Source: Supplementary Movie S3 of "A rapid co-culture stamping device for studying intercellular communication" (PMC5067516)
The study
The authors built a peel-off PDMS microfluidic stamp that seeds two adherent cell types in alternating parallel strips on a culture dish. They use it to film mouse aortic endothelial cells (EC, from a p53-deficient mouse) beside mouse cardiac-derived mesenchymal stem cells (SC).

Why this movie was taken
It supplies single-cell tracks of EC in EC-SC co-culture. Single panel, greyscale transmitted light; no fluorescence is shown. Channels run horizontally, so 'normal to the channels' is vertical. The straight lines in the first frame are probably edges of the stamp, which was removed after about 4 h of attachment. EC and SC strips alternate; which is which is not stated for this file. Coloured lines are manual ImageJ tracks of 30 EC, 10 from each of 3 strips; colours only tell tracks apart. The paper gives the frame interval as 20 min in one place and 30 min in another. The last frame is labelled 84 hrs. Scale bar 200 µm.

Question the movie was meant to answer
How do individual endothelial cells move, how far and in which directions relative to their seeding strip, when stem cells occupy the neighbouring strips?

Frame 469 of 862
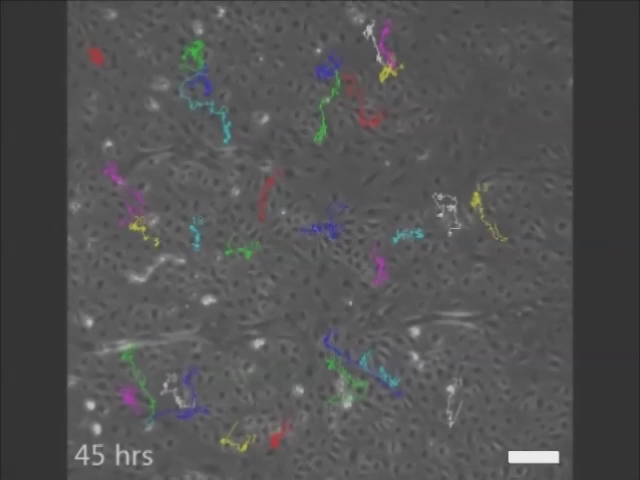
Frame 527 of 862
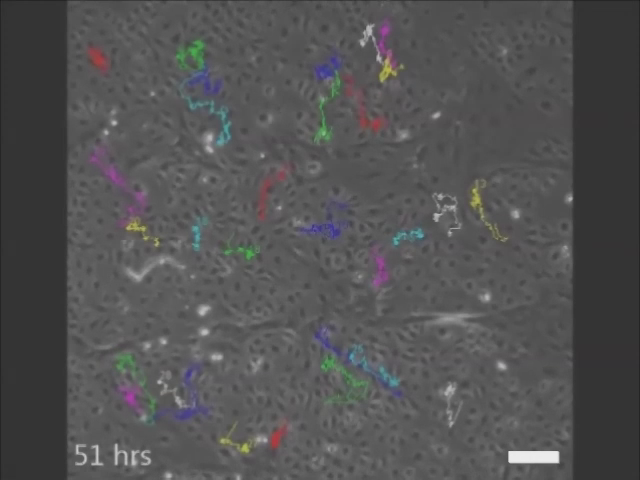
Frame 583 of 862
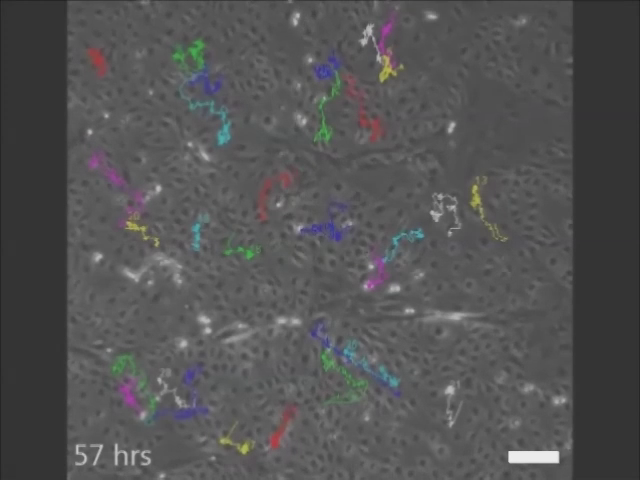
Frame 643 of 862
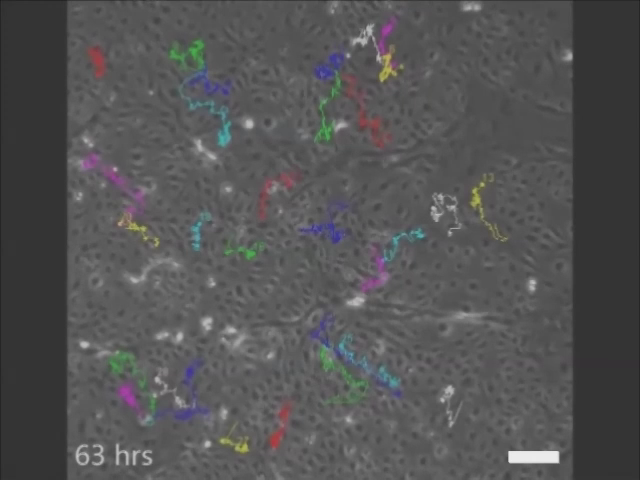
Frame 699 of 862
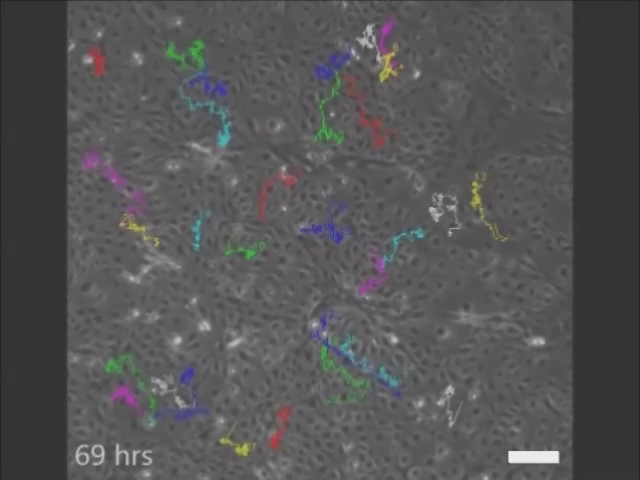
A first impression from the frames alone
Multicellular ridges repeatedly rise, break and re-form along one moving border. Seen: a cable at 45 h fails by 51 h, bundles at 57 h break by 63 h, and an arch bright at 75-78 h is gone by 84 h. No lasting hole opens and a faint seam often remains. Inference: this resembles load-and-fail behaviour, in which aligned cells contract or are squeezed until adhesion gives way. Because the ridges arise at different positions along the border, this is recurrence along an interface, not a proven cycle of one structure. The background does not describe it.

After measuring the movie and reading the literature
Trapped stem-cell strands brighten, then break up piecemeal
As endothelial cells close in from both sides, the stem-cell strip between them is squeezed to a thin seam, and bright strands light up at four places along it at different times; three of the four were lost by the end of the film and the fourth was breaking up.

Two tests the load-and-fail idea needs are missing. My recoil measurement failed technically, and no single-cell-type movie is available. The mechanism is therefore untested.

The bright ridges themselves are real. They lie on the remnant of the second stem-cell strip, which begins as a broad nucleus-poor band and is squeezed between two endothelial strips. Nuclear counts show the band narrow by frame 381 and indistinguishable at the end. Four of four named sites on it brighten more than any of 56 windows elsewhere (prominence 2.5-4.9 against at most 1.8), at staggered times. Sharpness drifts smoothly, so focus does not explain this.

The first reader's story needs trimming. The right bundle stays bright for about 19 h while its neighbours fail. The arch is fragmented but still there at the last frame, so three of four sites are lost. The left cable does not visibly snap: over about 3 h it beads into bodies that spread or round up. No full ridge clearly re-forms where one failed, but two of four traces have extra, smaller rises, so single episodes are not proven.

Other movies agree only in part. S1 is apparently the same dish. Two of its other seams form ridges but keep remnants in the frames viewed, and on strip 1 of the main movie only one site rises and falls beyond the null. S2 is independent: GFP-marked stem-cell cords lie between endothelial islands, and one strand breaks and shortens to a ball. Its brightest part carries little green, so the bright cells are not proven to be stem cells.

The paper already supplies the main explanation. Endothelial cells confine stem cells to narrow filaments and push them back to form elongated bundles, which it says is absent from single-type controls (Fig 4). Its Fig 6D shows the inward reversal just before these ridges peak. Break-up is not described in what I read. The nearest other paper opened, PMC9276766, reports necking of a squeezed middle tissue in epithelial sheets.

I conclude that these are stem-cell bundles under endothelial overgrowth, lost piecemeal on this border (about 0.8). A load-and-fail cycle is not supported (about 0.1). What remains new is small: the staggered break-up, seen at three of four sites here and in one strand elsewhere. Fully labelled stem cells, height imaging and laser cutting would settle identity and tension.

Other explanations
1. Load-and-fail cycle (tension, rupture, re-forming). For: aligned taut-looking strands; the S2 remnant shortens towards one end; extra rises in 2 of 4 windows; on the second S1 seam a filament at 1021-1141 is followed by a ridge overlapping it at 1201-1321. Against: no clear second full ridge at a failed site by eye, slow beading over about 3 h, one bundle bright for about 19 h. Recoil untested. About 0.1 as a cycle; tension in single strands remains open.
2. Dying or rounding cells and debris collecting on seams. For: bright round bodies at break sites and the immobile lump on the S1 fourth seam. Against: aligned strands come first. Likely a contributor to late brightness; about 0.05 as sole cause.
3. Endothelial pile-up without stem cells. For: low green on the S2 ridge. Against: the spindle band is visible beforehand, and the paper states confinement is absent from single cultures. About 0.05.
4. Focus, display or codec artefact. Against: smooth sharpness trend and independent timing. Below 0.02.

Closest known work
PMC5067516 (source, opened): the same bundles, attributed to endothelial confinement; break-up not described in the parts read.
PMC9276766 (opened in part), nearest other paper: in colliding monolayers an inner tissue squeezes between outer ones as streams 'progressively necking down to the single-cell scale'; denser tissue displaces less dense, and a faster-expanding tissue can engulf a slower one. Same: squeezing and necking of a middle tissue. Differs: epithelial cells, migrating streams, no bright ridges or break-up in the passages read.
Abstracts only: PMC11378474 (compression, jamming or live extrusion), PMC9257086 (model of squeezing and extruding infected cells).
Left as new: only the timing and piecemeal break-up of the bundles after they form.

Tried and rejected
Repeating cycle: no clear repeat of a full ridge in kymographs, though 2 of 4 window traces have extra rises. Focus change: rejected. Recoil by patch correlation: discarded, no result either way. Ridge object counting: caught static white tracks and labels. A fixed control window was contaminated by a white track and replaced by 56 null windows. Green on the S2 ridge: ambiguous. A first filter script returned nothing and supports no claim. In the literature, five of the six searches gave only general cell-competition, Eph-ephrin or unrelated papers; the one opened came from a check.

